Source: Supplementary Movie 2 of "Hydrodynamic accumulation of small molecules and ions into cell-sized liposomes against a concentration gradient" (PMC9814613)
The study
The authors use an automated microfluidic microscopy platform to study how small water-soluble molecules and ions interact with preformed, protein-free, cell-sized liposomes under flow, as models of protocells. The liposomes are made of POPC, POPG and cholesterol (9:1:1) and contain no living material.

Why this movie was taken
Most experiments watch liposomes held still in trapping nests; this one looks instead at liposomes travelling through the size-sorting module of the trapping device, an array of microposts that separates particles by size through repeated contact with the posts. The liposome membrane is stained with Texas Red DHPE (red). The liposomes flow together with 5 µM uranine, a green fluorescent dye, in 1 mM fructose. Uranine fluorescence is weaker at low pH. Epi-fluorescence, single field of view; the printed label reads 40 uL/h (flow rate). Scale bar 500 µm. The frame interval is not stated and no clock is printed.

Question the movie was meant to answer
How do the red and green signals of individual liposomes compare with the surrounding solution as they move through the micropost array, and do they change along the way?

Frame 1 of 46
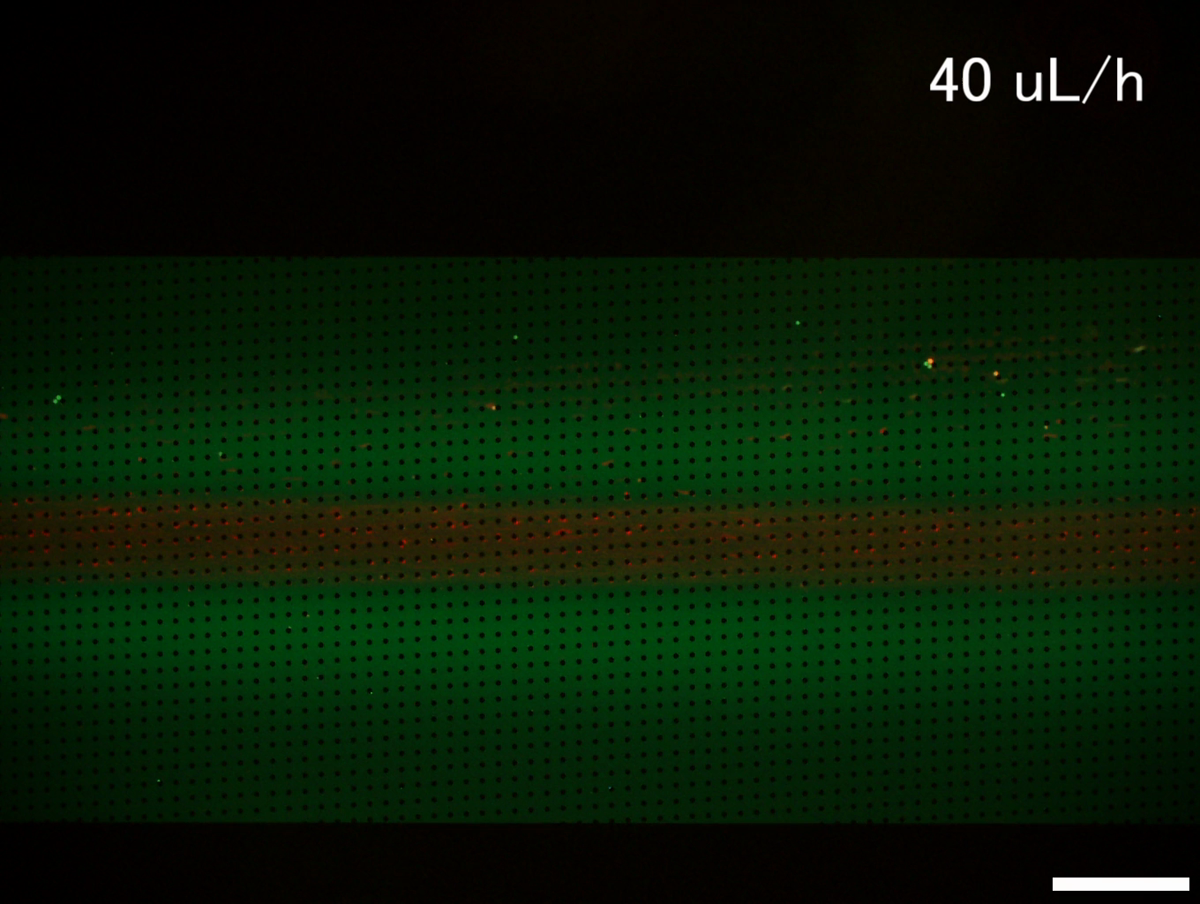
The system is a suspension of protein-free liposomes, membrane shells of POPC, POPG and cholesterol with no metabolism or transporters, so anything they do with a solute must come from lipid chemistry, permeability and flow. Texas Red DHPE marks their membranes and uranine reports the dye around, on or inside them. POPG makes the bilayer negatively charged, and uranine is anionic at neutral pH, so simple electrostatics would not favour binding. In such post arrays, particles above a critical size are bumped sideways at successive posts, while smaller ones follow the streamlines. The experiment asks whether travelling liposomes gain or lose uranine signal relative to the solution.

Sorting already appears established. Most Texas Red signal stays in a central stream, probably small liposomes and lipid fragments, some of it lodged beside posts. Scattered brighter liposomes lie outside it, mostly on one side and farther out toward one end of the array, as expected for larger, deflected vesicles. Their uranine already differs with place. Those still near the stream are about 10% dimmer than the solution they displace, so they probably hold less dye than the bath, whereas several of the farthest-deflected ones shine above their surroundings. Either liposomes acquire dye along the way, or two populations are present. Uranine is also weaker within the central stream, at roughly half the level alongside it, perhaps because laminar flow keeps a dye-poor liposome suspension from mixing; lower local pH is possible but untested here.

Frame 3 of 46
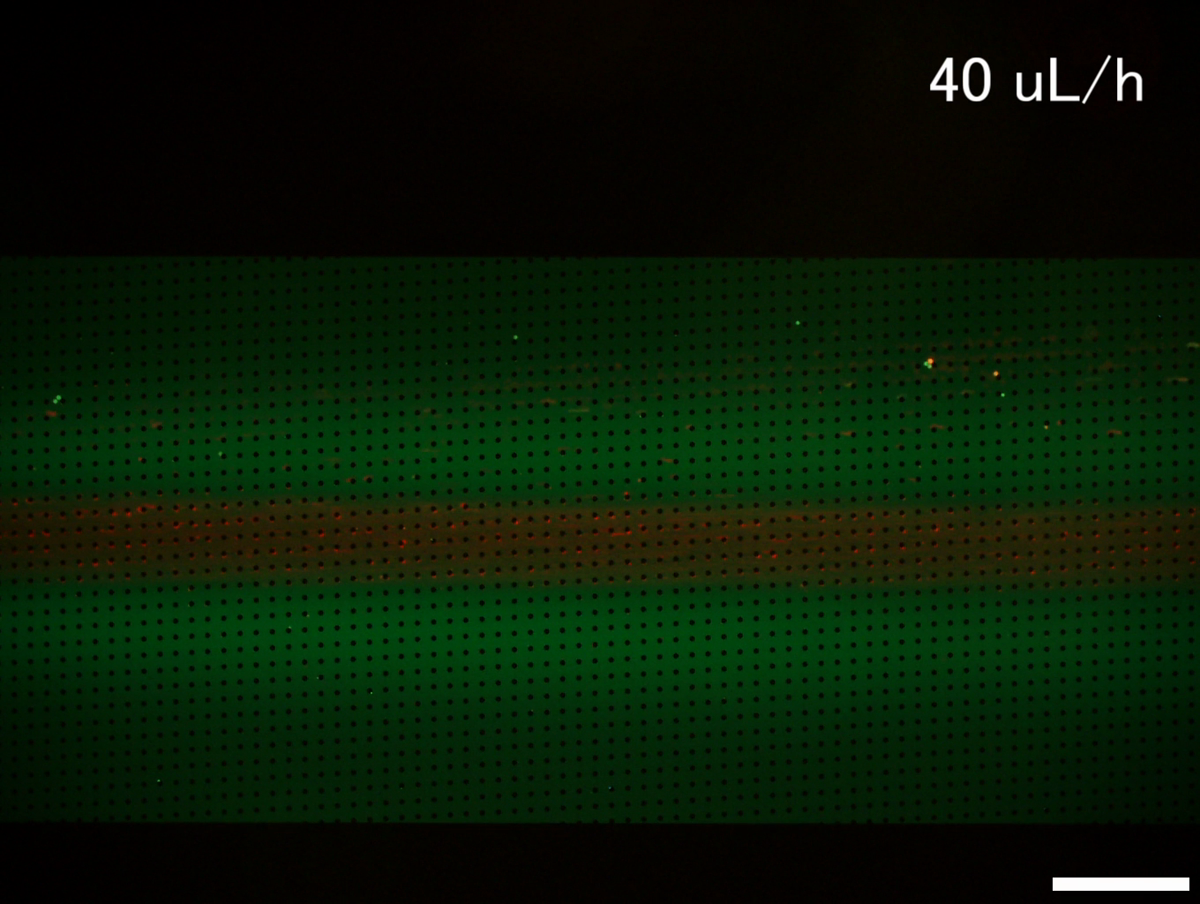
The liposomes are being carried downstream, and their paths now show the sorting directly. Over two frames, several Texas Red-labelled liposomes outside the central stream advance about four post spacings (roughly 200–250 µm) and drift slightly farther from that stream, consistent with repeated bumping by posts. A bright membrane patch inside the stream moves a similar distance without visible sideways drift, as expected for material below the critical size. Other Texas Red spots stay beside the same posts, probably as adhered lipid.

The brightest uranine spots do not move, so they are stuck particles or lipid aggregates; uranine without Texas Red there may mark dye-binding debris. Travelling liposomes mostly appear as short Texas Red streaks, with a few uranine-bearing streaks near the downstream end. In these the two labels lie on the same body even while it moves, so the uranine belongs to the liposome rather than to a neighbour. One uranine-bearing liposome separates from a Texas Red-rich one it overlapped in frame 1 and runs ahead as a long streak. None shows a clear gain or loss of uranine over this short distance, and the dye-poor central stream persists.

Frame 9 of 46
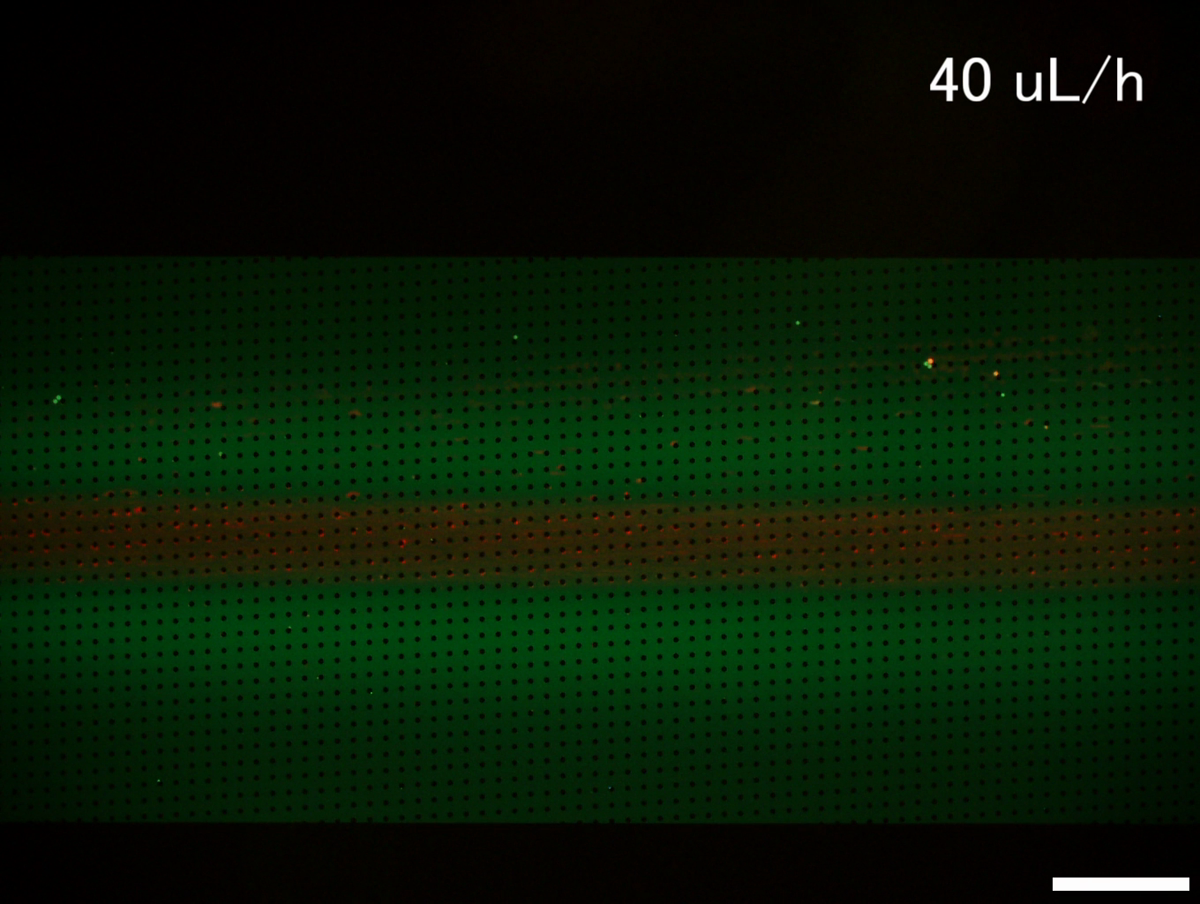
Bumping continues to carry the larger liposomes away from the small-lipid stream. Several Texas Red-labelled liposomes advance roughly 0.6–0.7 mm, about 10–12 post spacings, and shift outward by only some 40 µm, so deflection probably builds up through many small post contacts. At the stream's edge, a bright liposome or lipid cluster appears to be moving out in the same way, suggesting sorting is still under way within this field.

One uranine-bearing liposome takes a straighter path, first running nearly twice as fast as its neighbours as a long streak, then slowing to their pace and becoming compact. It may have passed from a faster gap between posts into slower flow, or met posts more often. Its peak uranine more than doubles but its total rises by only about a third, so most of that brightening is reduced motion smear. A slower gain begins elsewhere: the brightest Texas Red liposome, farther upstream, goes from about 5% to 15% above the uranine of the surrounding solution while remaining compact. Other deflected liposomes stay within about 10% of the solution. The central stream remains dye-poor.

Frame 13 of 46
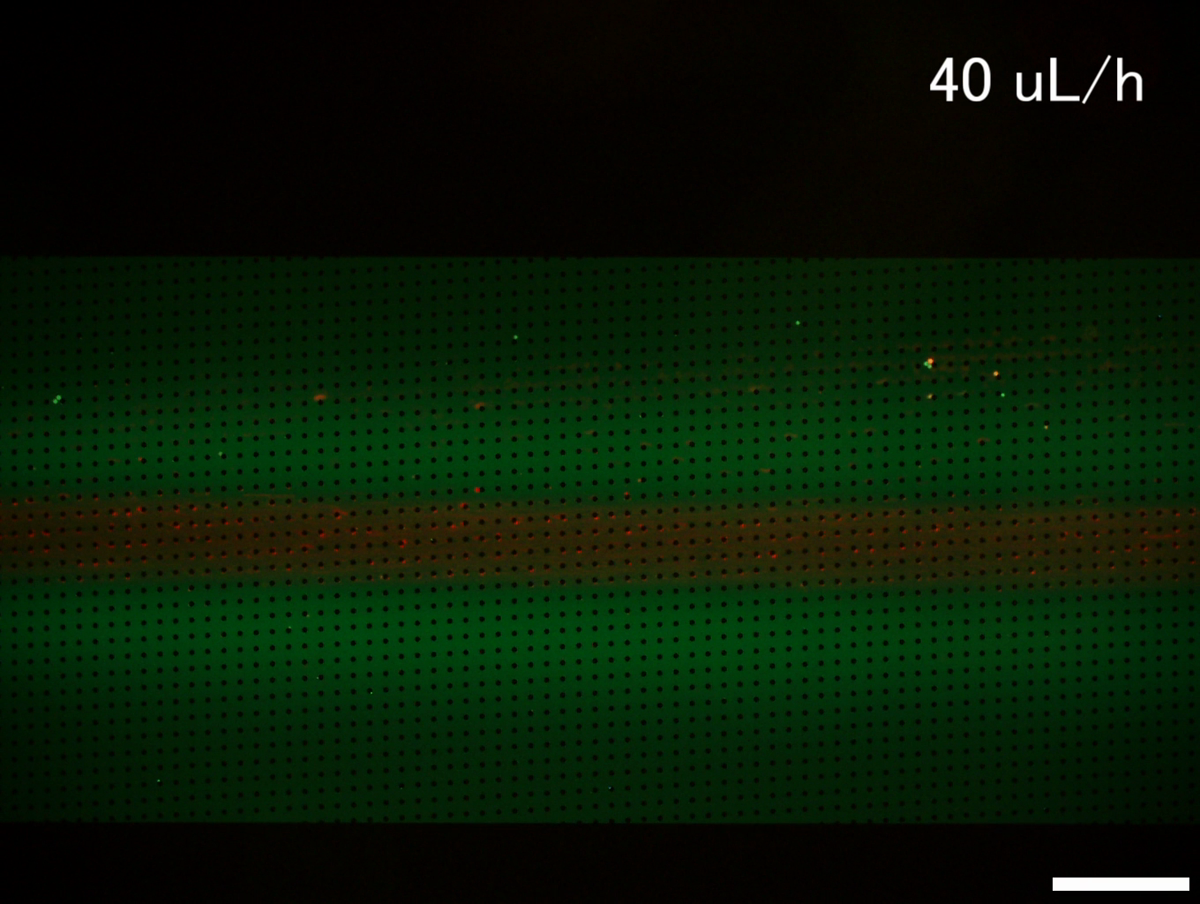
Repeated bumping now steers several liposomes along nearly parallel paths, consistent with deflection set mainly by the post geometry. Texas Red-labelled liposomes outside the stream advance about 380–460 µm and move outward about 30 µm, close to the ratio seen earlier. The slowest, which is also the brightest in Texas Red, probably meets more resistance at the posts, perhaps because it is larger. The liposome or lipid cluster at the stream's edge keeps pace but shifts only about 20 µm. It ends as a compact spot just outside the stream, supporting continued sorting. Thin material along this edge moves roughly twice as fast, probably small lipid following the streamlines.

What is probably the same uranine-bearing liposome as before now moves outward like its neighbours, so its earlier straighter path was probably temporary. Its total uranine hardly changes. The slow, bright liposome keeps gaining, now about 20% above the local solution, and another outer one upstream rises from level with the solution to some 7% above it. No tracked liposome visibly bursts during these post contacts.

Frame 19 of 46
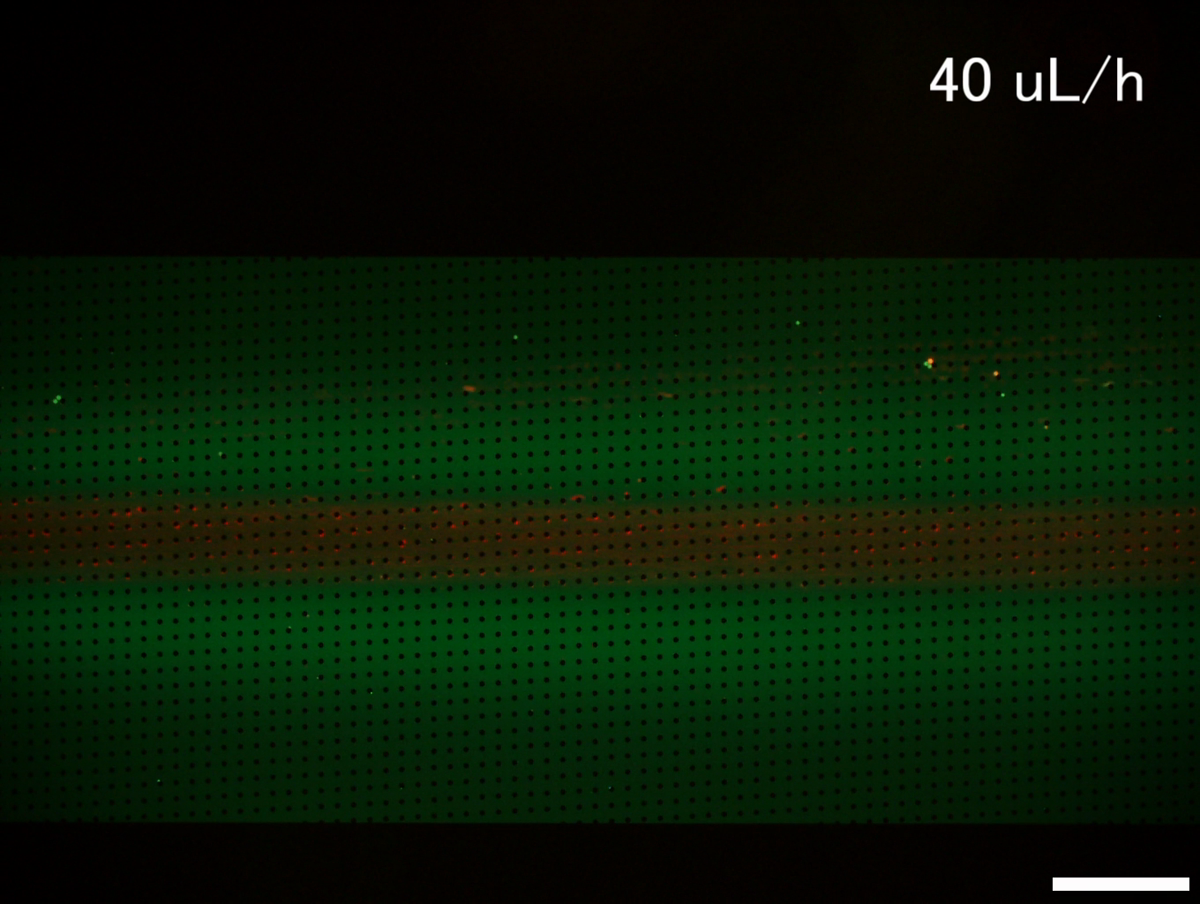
Objects at the edge of the small-lipid stream now seem to alternate between two ways of moving, as expected for particles near the array's critical size or soft enough to squeeze past posts. The cluster that had just left the stream speeds up and smears along its edge, then slows and becomes compact; it covers about 0.9 mm with almost no net outward shift. A second edge streak also slows to a compact Texas Red spot before speeding up again. This weakens my earlier reading of continued sorting there, and the fast edge material may include whole liposomes or clusters rather than only small lipid.

Two liposomes farther out stay in steady bumping, advancing about 550 and 680 µm and moving outward 30–40 µm. The slower and brighter of them climbs from about 20% to nearly 40% above the surrounding uranine, with its Texas Red little changed, so the gain is in dye signal rather than in membrane or focus. What is probably the uranine-bearing liposome keeps its signal while deflecting, now as a streak, so its membrane has not visibly released the dye. Objects near the stream stay at or below the solution's level.

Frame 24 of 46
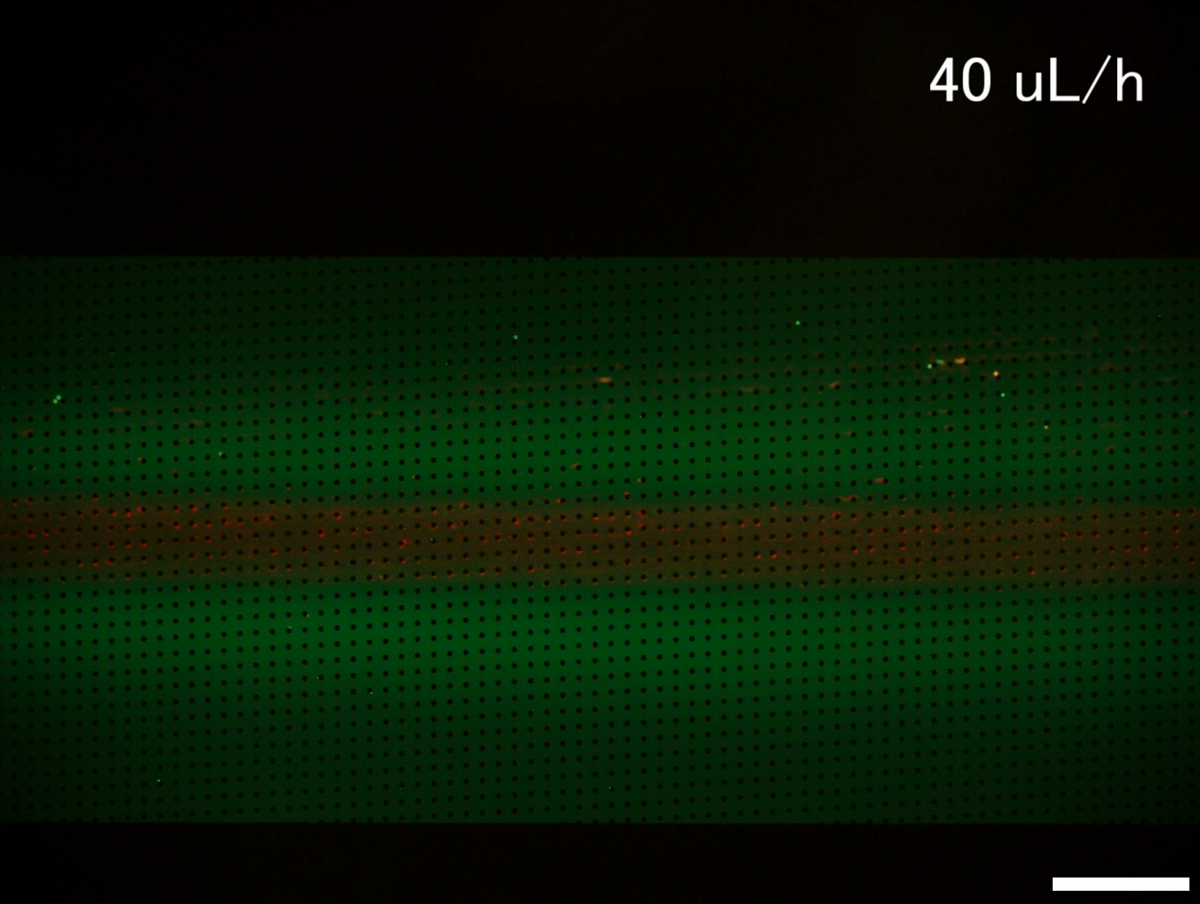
A cluster held in the outer liposome stream comes apart, so what I had grouped with fixed debris includes weakly bound, mobile material. It stays in place until its Texas Red-rich part begins to stretch downstream; one frame later that part lies about 110 µm away, trailed some 70 µm behind by a uranine-weighted body, while one uranine-bright particle remains. Drag, perhaps aided by a collision, probably overcame adhesion to a post or between particles. Both freed bodies carry similar uranine and each carries some Texas Red, with the two labels coinciding on each, so these are two objects that parted rather than dye leaving a membrane.

At the small-lipid stream's edge, the cluster that had zigzagged now bumps steadily, advancing about 580 µm and shifting outward 30 µm, which restores some support for continued sorting there. Its neighbour, by contrast, runs about 1 mm with a mid-course burst and no net deflection. Two outer liposomes advance about 500 and 610 µm, each deflecting some 35 µm, and both keep gaining uranine: one rises from nearly 40% to about 50% above the solution, the other from about 10% to 20%.

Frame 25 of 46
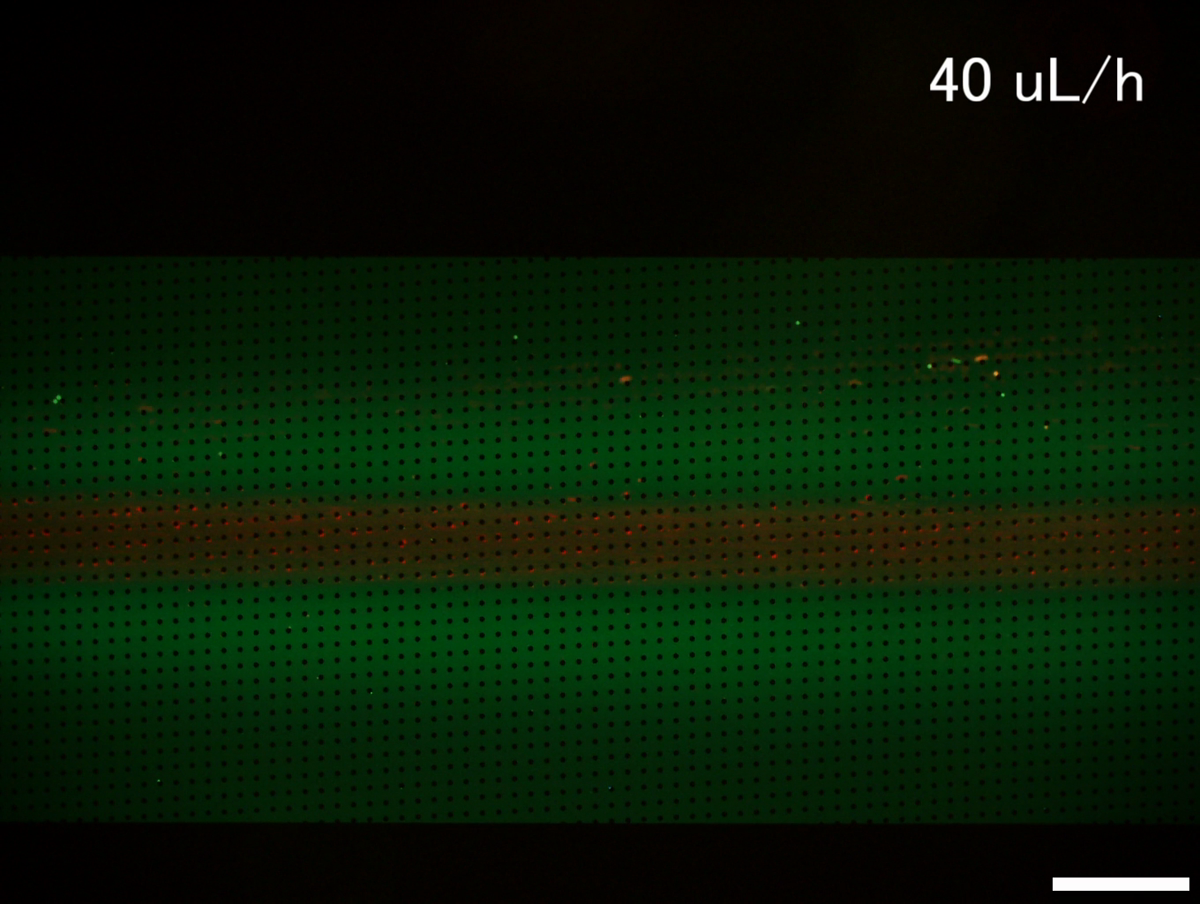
The freed cluster fragments are now travelling as separate particles. The Texas Red-rich part advances about 75–80 µm, matching several nearby liposomes, so it has probably joined the general flow. The uranine-weighted part follows more slowly, about 55–60 µm, and the gap between them widens from roughly 75 to 90 µm. Unequal contact with posts could explain the difference in speed. The uranine-bright particle left behind stays put, presumably still adhered. The leading part again carries as much uranine as the trailing one, on top of much stronger Texas Red, so the fragments differ mainly in how much stained membrane they hold; nothing in this step indicates exchange of dye with the solution.

At the small-lipid stream's edge, one cluster advances about 80 µm with a slight outward shift. Its neighbour goes from a streak to a more compact spot without clear deflection, consistent with being slowed at a post. Neither visibly gains uranine.

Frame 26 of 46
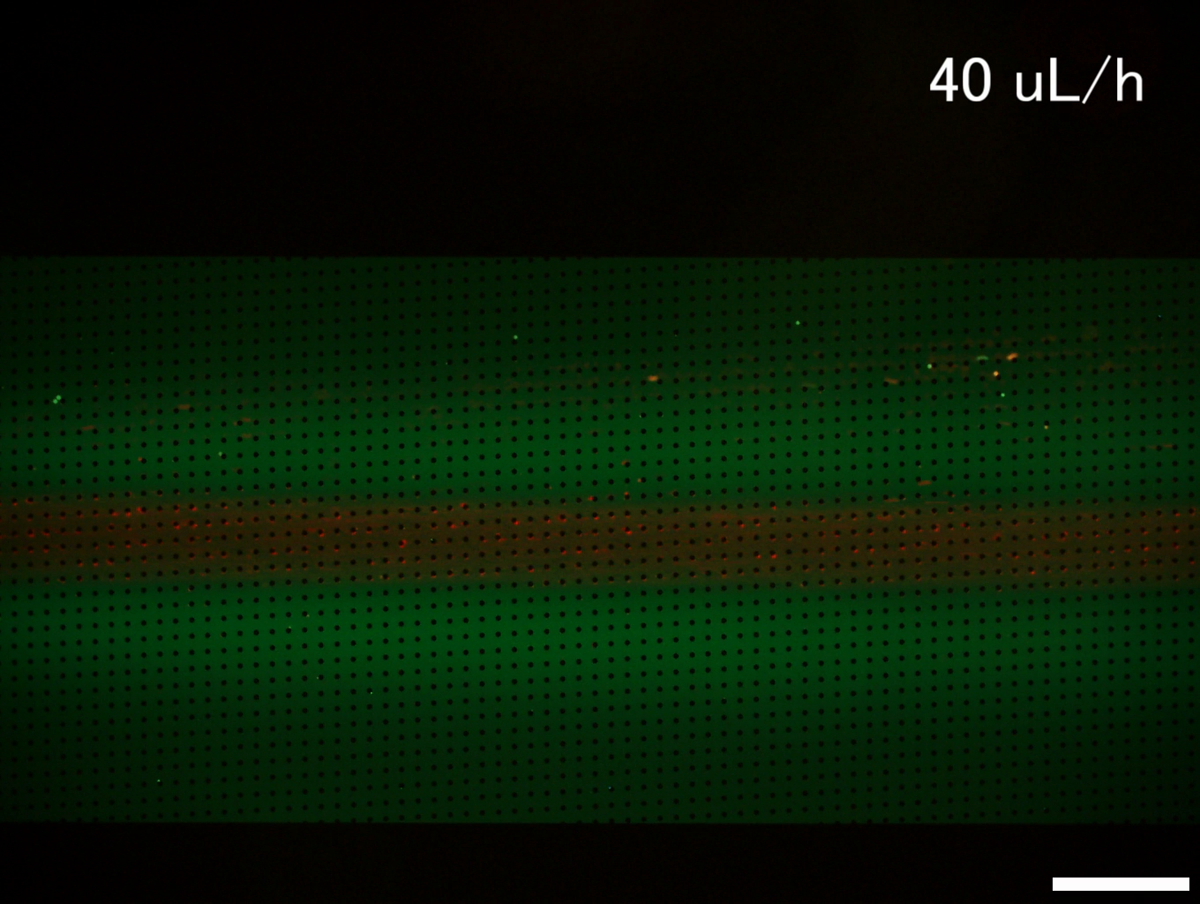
The freed cluster fragments keep separating as they pass the posts. The Texas Red-bearing part advances about 110 µm and the uranine-bearing part about 95 µm, widening the gap from about 90 to 110 µm. Both moved faster than in the previous interval, but several Texas Red-labelled liposomes farther upstream also cover about 100–135 µm, so the speed-up is not specific to the fragments. The slower fragment appears as a short arc beside a post, probably its path bending around the obstacle. Each fragment keeps its dominant label, and the uranine-bright remnant stays adhered.

At the edge of the small-lipid stream, the leading cluster moves about 80 µm and dips some 15–20 µm back toward the stream. Having arched over a post one frame earlier, it has probably dropped into the next gap, so the slight outward shift I noted then was not by itself net sorting. Its neighbour changes from a compact spot to a streak about 90 µm downstream, as if released from a post. No travelling liposome clearly gains uranine.

